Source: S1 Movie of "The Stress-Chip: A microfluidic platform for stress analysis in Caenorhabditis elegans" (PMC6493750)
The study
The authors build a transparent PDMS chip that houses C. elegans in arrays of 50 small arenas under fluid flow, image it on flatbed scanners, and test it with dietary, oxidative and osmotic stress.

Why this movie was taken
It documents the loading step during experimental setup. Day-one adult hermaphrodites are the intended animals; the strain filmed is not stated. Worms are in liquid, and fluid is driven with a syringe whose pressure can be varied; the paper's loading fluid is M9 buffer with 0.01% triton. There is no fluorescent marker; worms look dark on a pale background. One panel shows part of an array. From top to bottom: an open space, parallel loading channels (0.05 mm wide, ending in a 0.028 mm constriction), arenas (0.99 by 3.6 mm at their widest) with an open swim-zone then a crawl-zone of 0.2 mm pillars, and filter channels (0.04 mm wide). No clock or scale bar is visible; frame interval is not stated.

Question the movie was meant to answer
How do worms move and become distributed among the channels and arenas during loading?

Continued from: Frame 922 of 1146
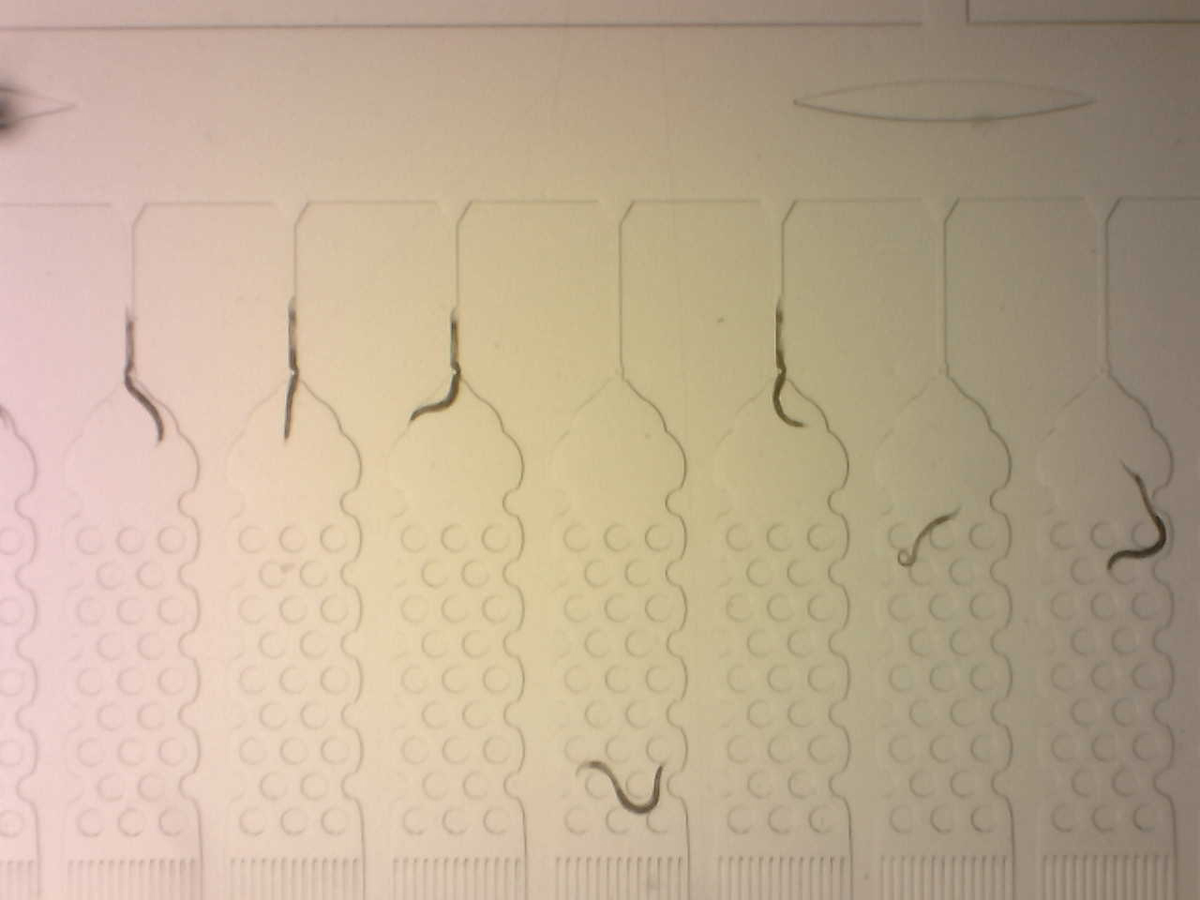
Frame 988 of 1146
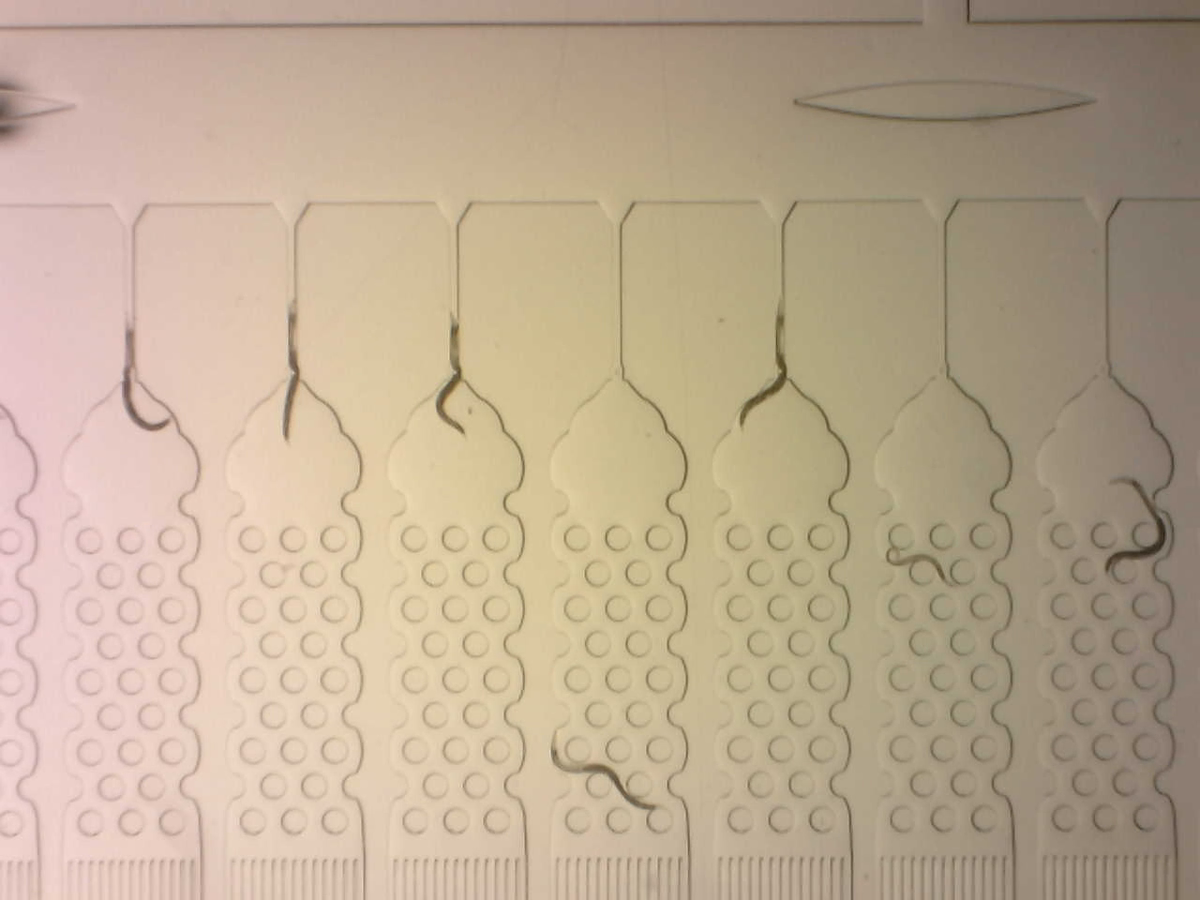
The gripped worms beat freely while pressure is low, each at its own pace. The first and fifth worms' free halves complete a cycle about every 20-28 frames and the third about every 45, sometimes bending to opposite sides and sometimes to the same side. The "nearly opposite phase" described earlier was therefore a passing coincidence, as expected if each nervous system drives its own rhythm. The fifth worm now sweeps right across its arena, so its earlier quietness was temporary; the second barely moves its tip. Weak flow may leave the free halves easier to bend, but the second worm shows that animals differ.

Late in the interval the chamber outlines sharpen and the upstream space widens, and all four trailing ends shift inward together, the first by most, so pressure is rising. A small speck also appears beside the third worm's constriction and moves into the swim-zone as this begins. If it is drifting debris, it marks inflow past the worm, but it could be an expelled egg.

Near the filter, the fourth worm's U-bend opens into a shallow wave as its body slides toward the side wall. The thin worm folds tightly, then extends its free end down the crawl-zone, while the seventh hooks its upper tip without leaving its place.

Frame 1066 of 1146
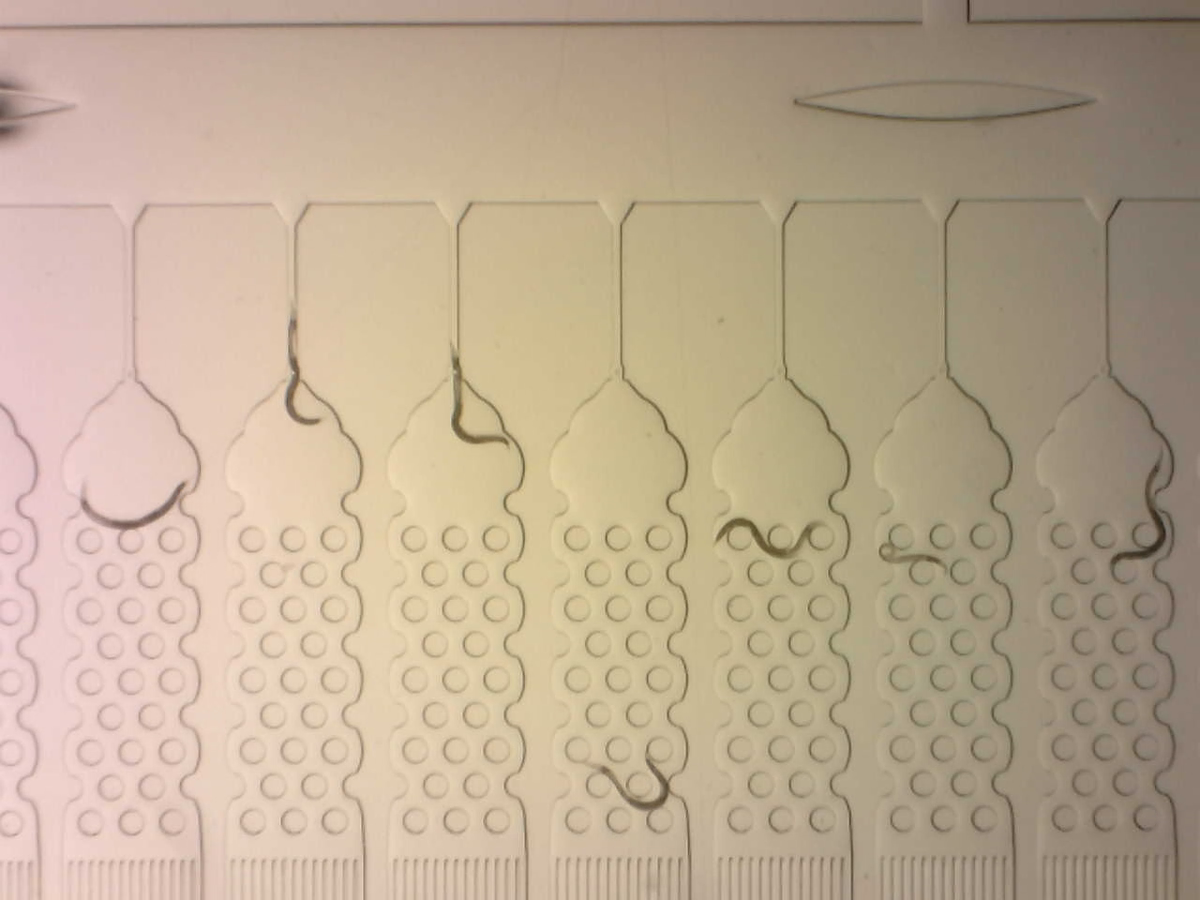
Loading resumes as pressure peaks: the first and fifth constrictions each release an adult, so five of the seven visible arenas now hold a whole worm. The first worm pops free early and quickly lands at the edge of the crawl-zone. Within a few frames, as the upstream space reaches its widest, the third and fifth worms jump forward together, by about 0.1 and 0.15 mm, while the second does not move. So synchronous a step points to shared pressure, and the second's failure to follow to its own girth or friction. The fifth goes later, near a second peak: its free half curls into a loop as its trailing end feeds down the channel, then it shoots out. Since its tip points back toward the constriction before release, pressure from behind probably expels it, rather than forward thrust. The third pauses after its jump, then creeps on toward the narrowing.

The speck from the last note drifts down through the third swim-zone and in among the pillars, supporting inflow past a gripped worm. The first worm stays draped near the first pillars, mostly bowed downstream though it breaks briefly into an S, so flow may press it there without stilling its muscles, and earlier notes probably understated arena flow. It is still limited: the fifth worm unwinds from a hook into a sinuous bend among the pillars, and the fourth re-bends without being pinned at the filter.

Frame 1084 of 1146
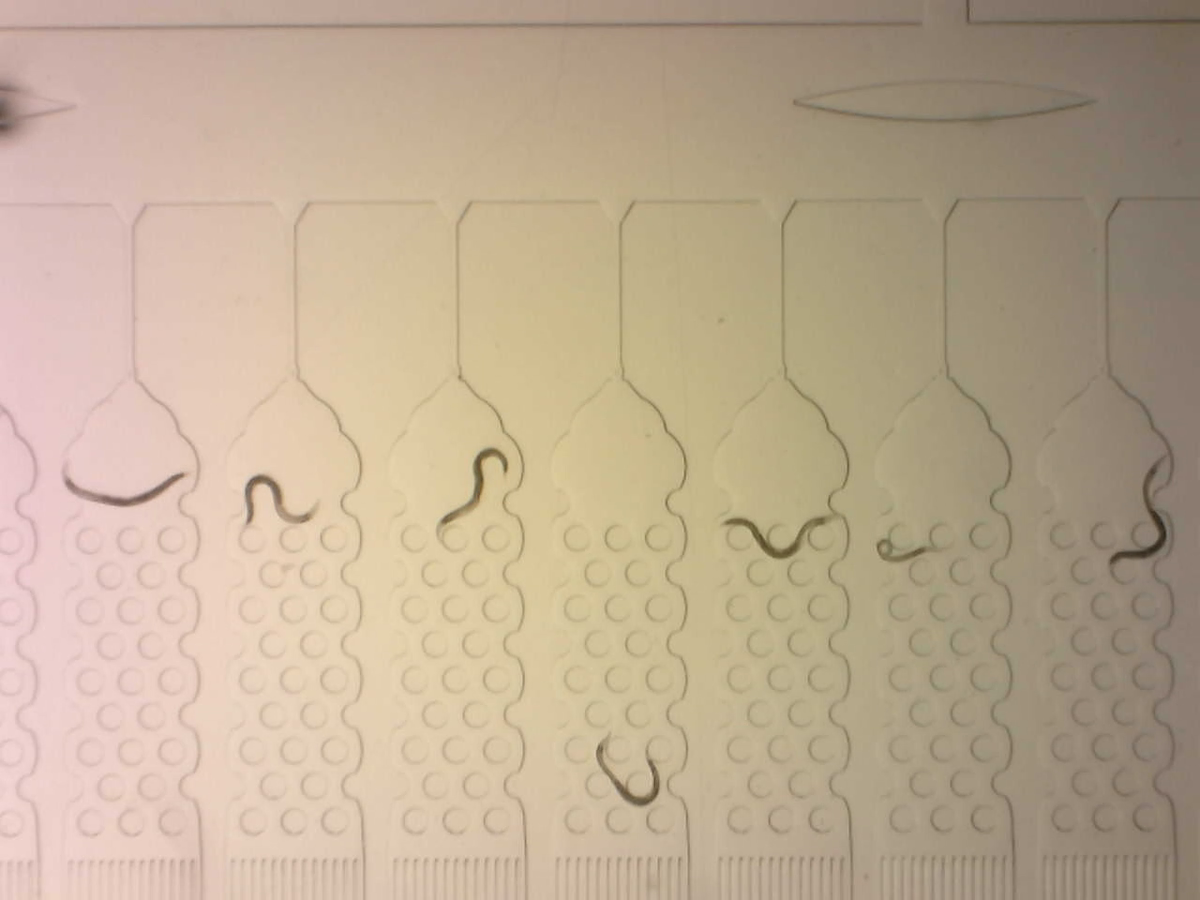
Loading is now complete in this view: the last two gripped adults are released close together, leaving one whole worm in each of the seven visible arenas. The third goes first, sliding out smoothly and reaching the edge of the crawl-zone in an S-bend. The second, gripped far longer, then feeds through faster and faster without a visible stop and pops free into a hooked posture. Pressure appears to have been high but steady, since neither the chamber outlines nor the width of the upstream space rises beforehand. Sustained pressure probably let each body creep and deform until its widest part cleared, after which the tapering rear followed quickly; girth or friction could set the order.

Only after the second release do the outlines fade and the upstream space begin to narrow, so the driving pressure is dropping, perhaps because the operator saw that loading was done. The first worm flattens its bow and lifts off the pillars, and the third edges slightly upward at about this time, which easing inflow or active bending could explain. The seventh swings its upper half off the wall and back, so it still moves actively. No arena receives a second worm.

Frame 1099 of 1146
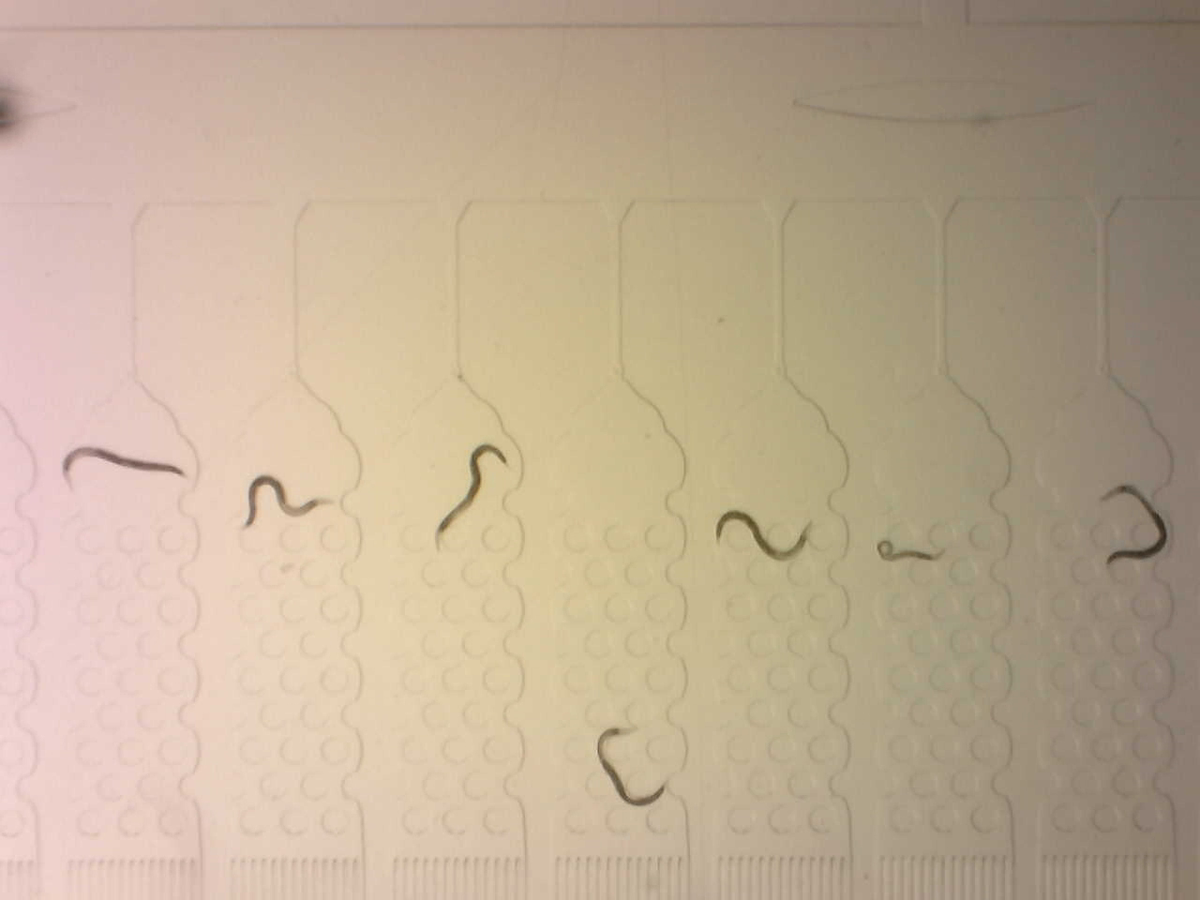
With loading finished, the worms' own undulation now dominates, most clearly in the first arena. That worm's downstream bow briefly deepens. Its left end then curls over into the opposite bend, and the old bow shifts along the body toward the right end and disappears, leaving the animal nearly straight and slightly higher in the swim-zone. A bend travelling along the body fits sequential dorsal and ventral muscle contraction. From other work, forward swimming waves run head to tail, so the left end is probably the head. The worm held this bow through most of the high-pressure period and gives it up as pressure falls, so flow probably helped press it into place while its own muscles now undo it.

The fifth worm likewise turns a V into an S, the fourth hooks its upper end, and the seventh peels its upper half off the wall. The second mainly lifts one end, while the third and the looped thin worm change little.

None is swept toward the filter. The chamber outlines fade while the upstream space narrows back toward its unpressurised width, so the driving flow is being withdrawn and the worms are largely left to their own movement. Occupancy stays at one per arena.

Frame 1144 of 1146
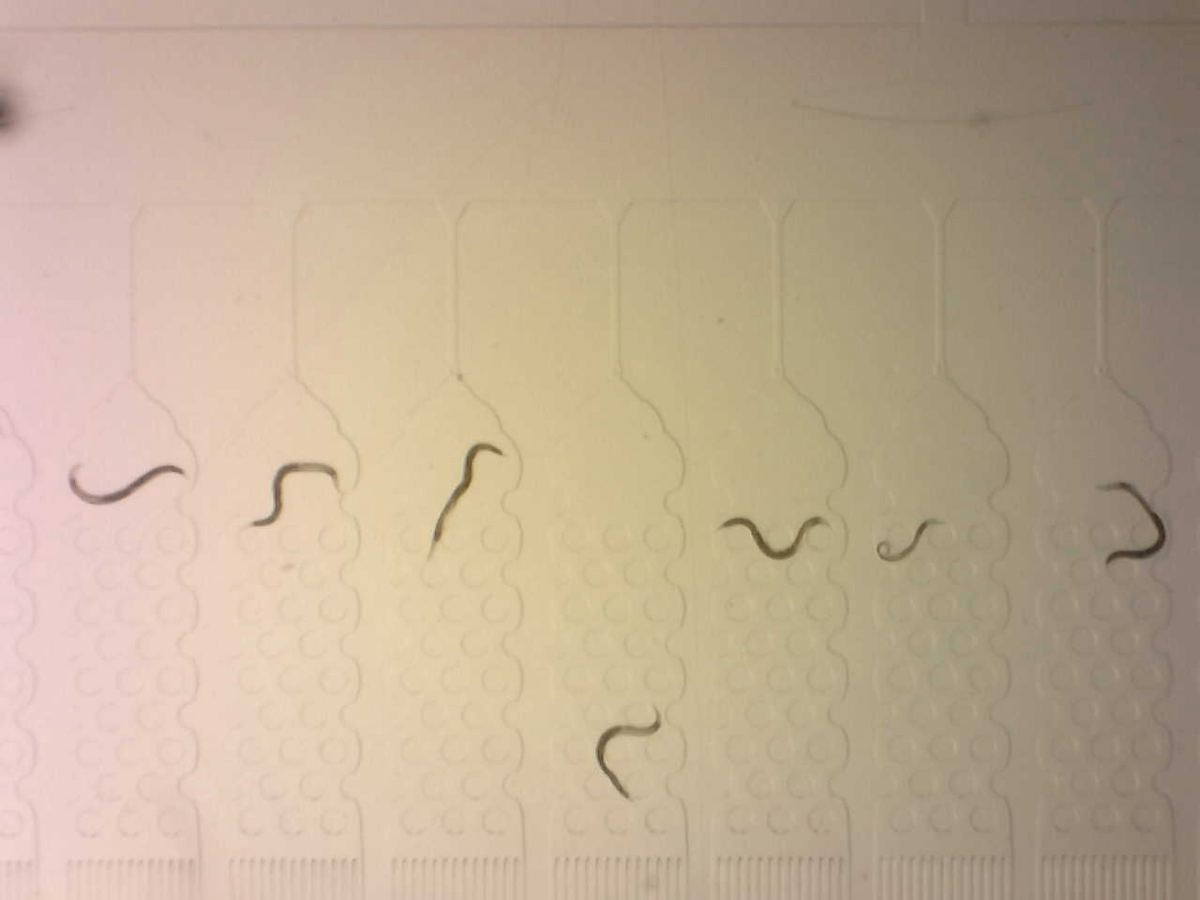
The loaded worms keep generating their own bending waves, and distribution stays fixed at one animal per visible arena. In the first arena, an upward bow passes from the left end toward the right. The opposite bow then replaces it and the left end curls up again, repeating the direction seen before. That strengthens the guess that the left end is the head, and fits a motor circuit driving alternating dorsal and ventral contraction. The worm nearly spans its arena, so the walls probably limit its travel.

The second worm's arch likewise shifts toward its right end, while the seventh swings its upper half up and back twice with its lower part held among the pillars. The thin worm opens into a sigmoid, and the fourth extends its upper end away from the filter. The third changes least.

None is swept downstream, so flow is probably weak now. Across the movie, bending aligned worms at the mouths, pressure probably drove the squeeze, and locomotion then helped set position.

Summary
Syringe pressure and muscle-driven bending together load worms through passages that admit them lengthwise. Frame interval is unknown, so times are frame numbers. At frame 1 all worms are upstream. Through frame 286 only the thin worm fully enters a channel, while thicker worms insert an end and then bend free, probably under low pressure. From about 307 to 448, under stronger inflow, end-first worms slip in while broadside worms stay at mouths or slide along the wall. Four adult-sized worms are inside channels by 448. Control then passes to the constriction: the thin worm is released by 472, and the fourth and seventh by 559. By 703 the last folded worm has unfolded and entered. Four adults remain gripped, their free halves bending with little progress, until the first and fifth are released by 1066 and the third and second by 1084. All seven visible arenas then hold one worm, and undulation continues to 1144.

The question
The movie answers this in large part. The worms' path is clear: they drift and bend along the entrance wall, align end-first, enter, squeeze through and then move within their arenas. Entry is reversible while only a tip is inserted (208–286), broadside posture delays it (331–703), and the constriction is the slowest step for several adults (559–1084). Pressure is not recorded, but the upstream space widens by up to about 35 µm as the chamber outlines sharpen, while the pillars stay in place. That probably shows pressure swelling the soft chip, and held worms move with it: several slide back together and then forward (440–472), four shift back and forth together (861–988), and two jump together as it peaks (about 1000). Pressure therefore drives the squeeze, while bending mainly sets alignment before entry and position afterwards. The final distribution is one worm in each visible arena (1084–1144), most near the first pillars and one near the filter. Actual pressure and flow rate remain unknown. Whether an occupant excludes a second worm is also untested: no worms remain upstream in view by 703.

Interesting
1. *Bending while gripped (847–1066).* Free halves swing with the mid-body held, the first and fifth about every 20–28 frames and the third about every 45, so each animal keeps its own rhythm. Other work finds both proprioceptive coupling along the body and separate rhythm generators in different body regions (PMC5780042). Active bending is fairly certain; which circuit applies is a guess, as heads are unidentified. The fifth began beating as pressure fell (about 917), but the second began under high pressure (about 1000), so flow alone does not set vigour. Test with calcium imaging at fixed pressure, including proprioception mutants.

2. *Slow squeeze, sudden release (559, 1066–1084).* The first adult went as pressure peaked, but the last two went under steady pressure. Slow creep, girth, egg load, stiffness or friction could set the delay; the pattern is clear, the cause uncertain. Test at fixed pressure with measured girth and egg number, cuticle-collagen mutants and paralysed worms; check afterwards for injury.

3. *The thin worm.* It is about 0.65–0.7 mm long against roughly 1.0 mm for the others, and one end is often tightly curled from 847 onward. The length suggests a late larva; a male is also possible, since males are slimmer and can curl the tail. Confidence is low, and its size makes its easy entry unrepresentative of adults. Higher magnification of the tail and vulval region would decide.

